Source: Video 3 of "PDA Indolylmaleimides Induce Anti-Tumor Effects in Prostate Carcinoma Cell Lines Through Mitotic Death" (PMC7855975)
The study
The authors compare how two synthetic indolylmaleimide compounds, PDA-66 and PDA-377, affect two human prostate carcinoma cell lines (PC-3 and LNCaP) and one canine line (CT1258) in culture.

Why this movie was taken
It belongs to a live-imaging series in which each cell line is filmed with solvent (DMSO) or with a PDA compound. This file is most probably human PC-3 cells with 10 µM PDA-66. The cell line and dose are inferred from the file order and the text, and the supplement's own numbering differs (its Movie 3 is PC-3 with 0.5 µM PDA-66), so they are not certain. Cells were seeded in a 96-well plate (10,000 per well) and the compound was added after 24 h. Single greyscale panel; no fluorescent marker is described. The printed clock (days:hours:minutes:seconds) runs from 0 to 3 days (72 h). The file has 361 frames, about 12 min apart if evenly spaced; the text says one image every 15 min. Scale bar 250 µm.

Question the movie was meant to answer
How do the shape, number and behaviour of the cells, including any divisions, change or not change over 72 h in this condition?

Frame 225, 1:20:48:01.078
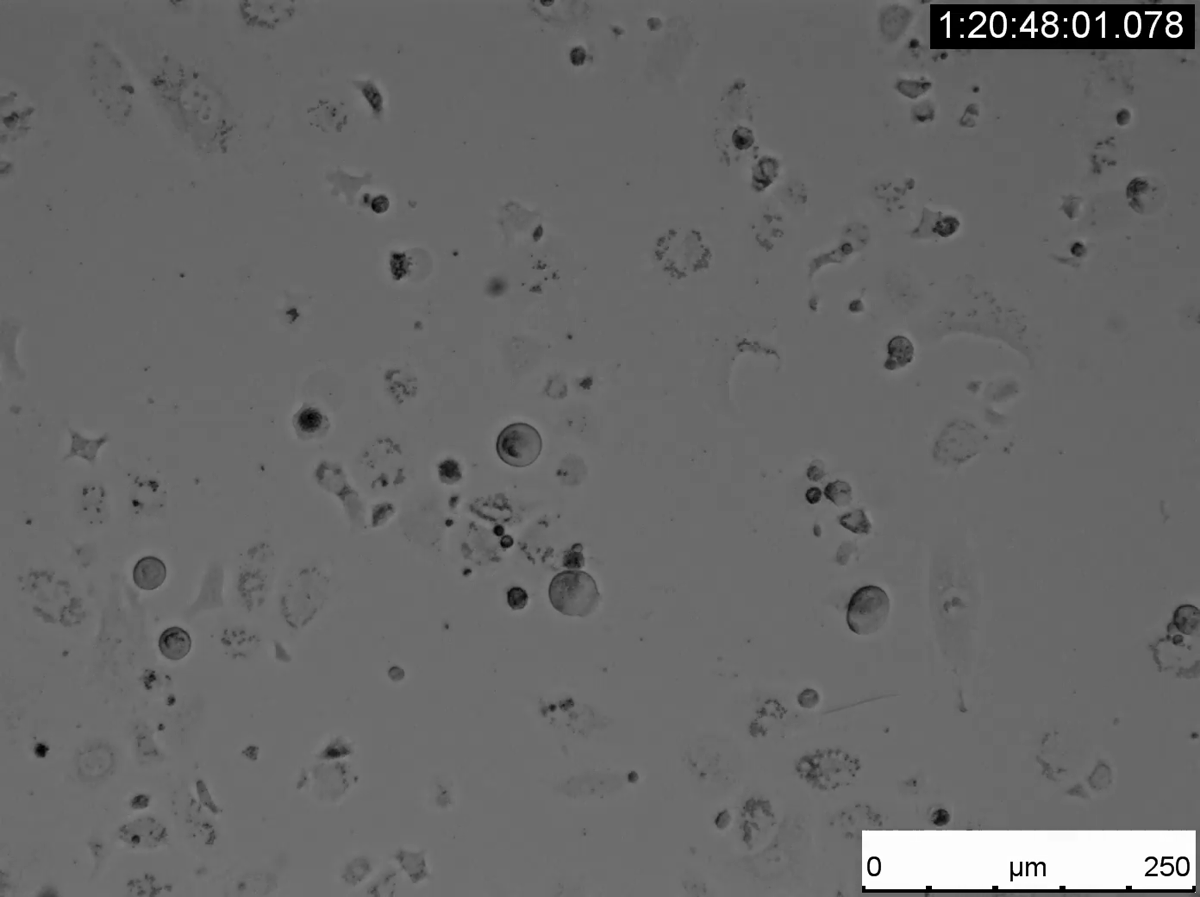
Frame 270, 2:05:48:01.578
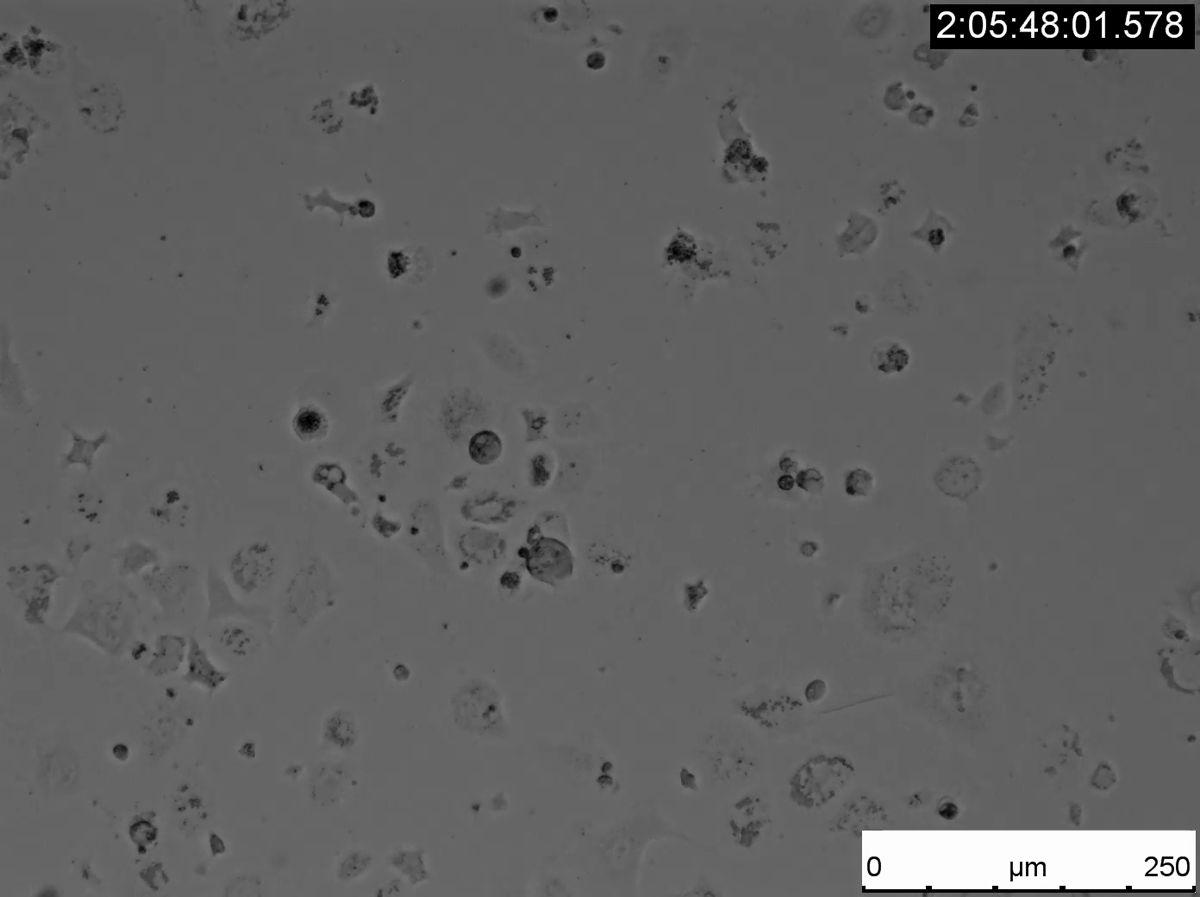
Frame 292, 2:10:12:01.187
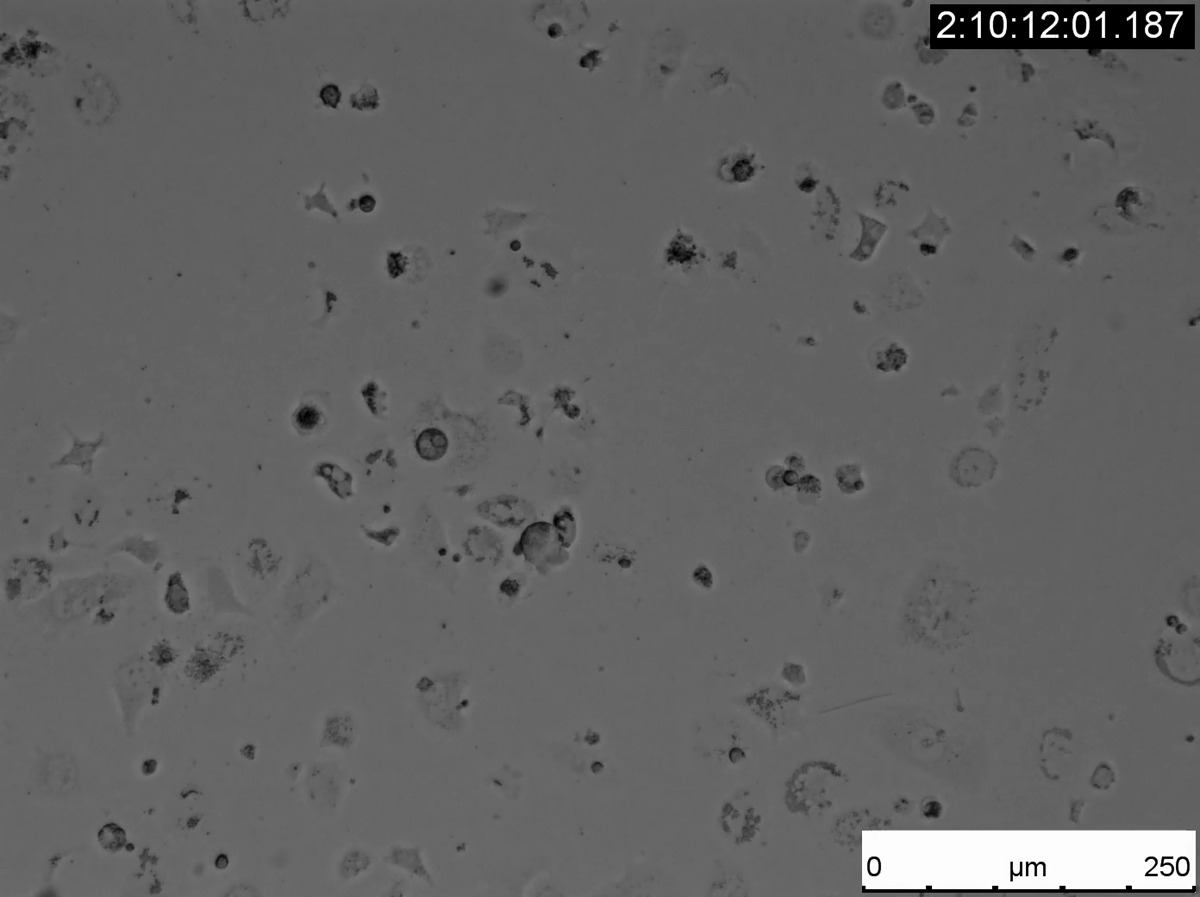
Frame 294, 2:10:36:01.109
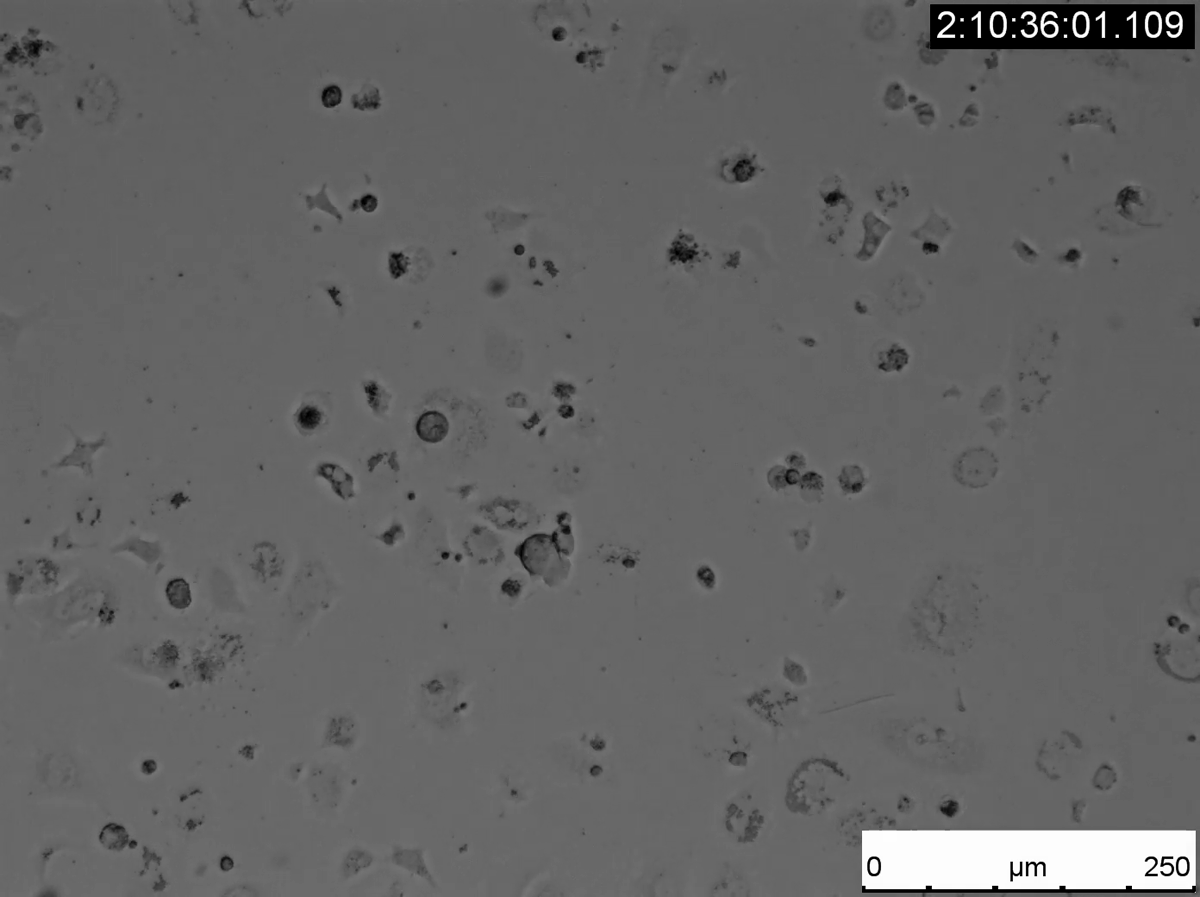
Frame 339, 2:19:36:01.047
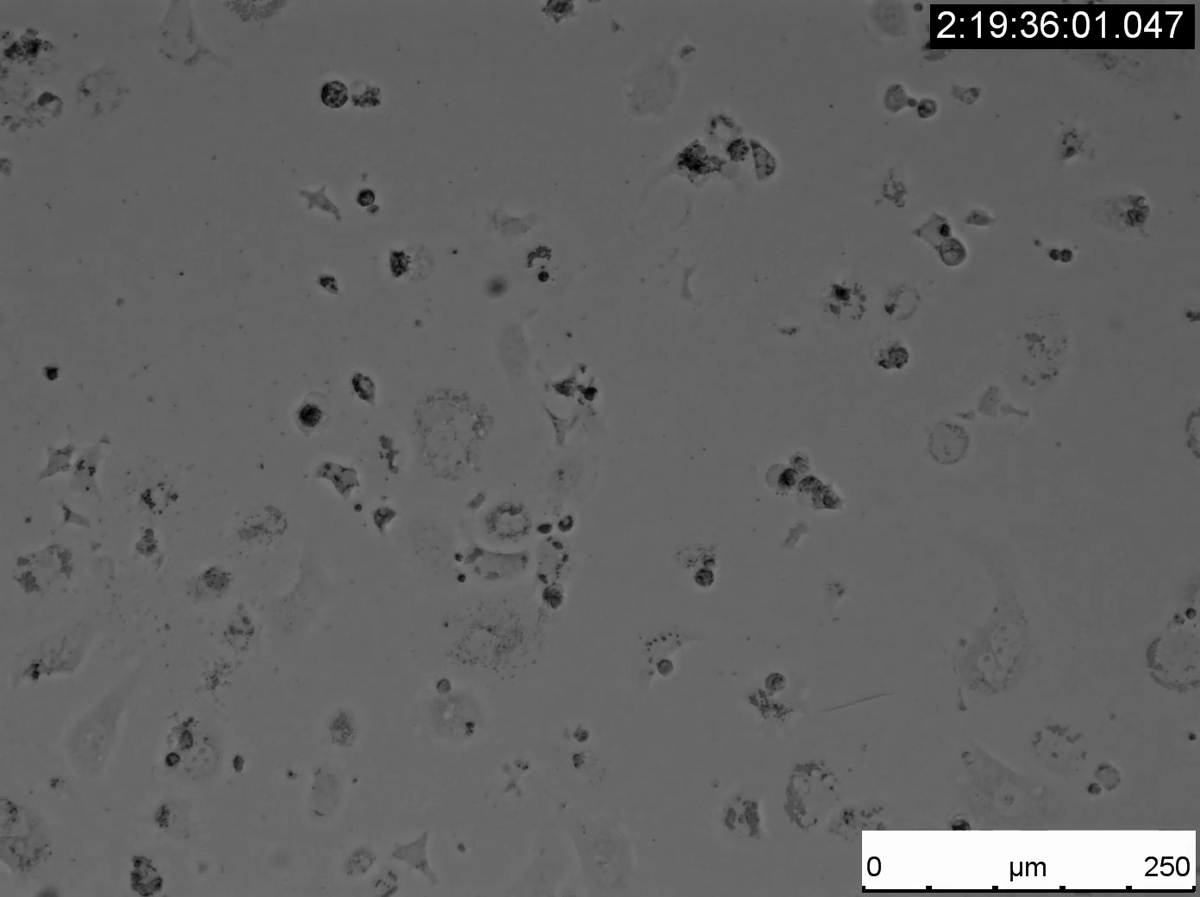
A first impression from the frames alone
One cell may keep its nuclei in a rounded dome for about 12 h while the rest of it is already spread. Seen: after breakup a sphere sits on a speckled sheet, moves about without leaving it, and shows several pale compartments by about frames 278-292. When the sphere vanishes between 62:12 and 62:24, only the sheet remains, now with several pale, nucleus-like compartments. Inference: the sphere carried a re-formed, multi-part nucleus while the peripheral cytoplasm had already re-adhered, so mitotic exit and re-spreading were uncoupled within one cell. This would explain where the compartments came from.

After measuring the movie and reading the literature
Round nucleus-bearing piece rejoins its spread cell remnant
In one drug-treated cancer cell that failed to divide, a small round piece that probably held its nuclei stayed beside or on top of the flattened remainder for about 11 hours and then apparently merged back within one 12-minute interval, leaving one large cell that seems to hold several nuclei.

The test that would settle this, a membrane or DNA marker with z-stacks, cannot be run on this movie, and my automatic test for nuclei in the sheet did not discriminate. What follows concerns one cell.

PC-3 cells given PDA-66 round up, stall in mitosis, and either die or slip back into interphase. The flagged cell slips in an odd way. It begins flat with two nuclei, is round by 34:24 and stays so for about 15 h. At 49:48 it breaks into a thin sheet and about four dark lobes, which coalesce by 51:24 into one 26 µm sphere. I tracked that sphere in every frame to 62:12, 10.8 h. Pale compartments are visible inside it from about frame 286.

Between 62:12 and 62:24 the sphere disappears. The sheet's area at that moment can be explained by uncovering, but it then grows about 30% more, and its integrated darkness about doubles. Darkness per pixel away from the sphere also rises, though contraction alone can do that too. Pale discs become clear in the sheet, several with nucleolus-like dots. Together this favours the sphere's contents joining the sheet over a loose ball floating off.

The 'dome on its own sheet' part is weaker. In frames 262-280 the sphere lay beside a contracted sheet with median overlap of only 3-7%, and sat largely over it only after about frame 285. This fits two unequal products of a failed division, touching or bridged, that later merged; one continuous cell with an unseen stalk remains possible.

The source paper already shows this class. Its Fig. 2E-J follows a PC-3 cell at 5 µM whose unequal daughters 'merge again'. I found that cell in Video_2: lobes at frame 84, a round ball beside a granular sheet by 90, then spreading, then fusion at 137-138, matching the printed 27:12-27:24. An H2B study of indole tubulin inhibitors reports fusion after aberrant exit, and unequal products after blebbing.

Counts are small. In the main movie 1 of 8 breakups or exits viewed as sequences showed merger with compartments appearing; of three other movies, one showed the wider class and none the 11 h round phase. The control was not searched systematically, so drug dependence is untested.

What is left as new is the delay in one unlabelled cell: a round piece, apparently with re-formed nuclei, persisting for about 11 h beside or over a spread partner. I rate it a new case of a known kind.

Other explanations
(1) One continuous cell: nuclei in a rounded dome while the periphery has spread (the reader's idea). FOR: sustained contact, sphere largely over the sheet in many frames after 285, fast flattening. AGAINST: 3-7% overlap in frames 262-280, sphere beside a contracted sheet; an unseen stalk would be needed. About 25%.
(2) Separate rounded cell or apoptotic ball that floats away at 313. FOR: other breakups leave dark balls on or beside sheets for hours (e.g. main, ball and sheet still present at about 200-230); area at 313 itself is explained by uncovering. AGAINST: the sphere's origin in the same mother; later area gain and the rise in integrated darkness. About 7%.
(3) Compartments are vacuoles, not nuclei. FOR: no marker. AGAINST: later discs carry nucleolus-like dots like those in the same cell at frames 150-172. About 7%.
(4) Display or compression artefact. AGAINST: sphere persists over 55 frames and the change at 313 persists to 360. About 1%.

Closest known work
Nearest, PMC7855975 (opened; source): same drug and probably same line, unequal products merge back into one multinucleated cell (Fig. 2G-J). Left as new: here one piece stays round about 11 h and partly over its partner; there both had spread before merging.
PMC5386718 (opened, passages): HeLa H2B cells with indole tubulin inhibitors; aberrant exit after multipolar alignment 'followed by fusion to form a single multinucleated cell', and another cell with intense blebbing and two unequal products that re-adhere. Same kind, with a DNA marker; passages read do not describe a round piece persisting on a spread one.
PMC2669054 (opened, passages): myxofibrosarcoma cells whose cytokinesis reverses, giving multinucleate cells; no drug and no round/spread split in the passages read.
PMC6721694 (opened, passages): heat-stressed cells; slippage, cytokinesis failure and cell fusion as routes to polyploidy.
PMC4891019 (abstract only): cytokinesis regression after chrysotile. PMC13672370 (abstract only): nuclear instability after slippage.

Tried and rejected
The first texture mask leaked into the sphere's halo and neighbours; replaced by a dark-speckle mask, which still fails in single frames and only partly recovers sheet under the sphere. The automatic nucleus-like-disc count did not discriminate and is not used. The search for similar spheres in main and Video_2 was inspected by eye and is not a census; Video_2 detection missed or merged some cells. The dark spiky rounding at frame 361 is one frame and could be mitotic entry or death; not interpreted. The neighbouring large sphere near (540,560) spreads directly at about frames 299-304 with no sphere-on-sheet stage. Cytoplast/karyoplast and monopolar cytokinesis searches gave no closer paper. Controls were not searched systematically.

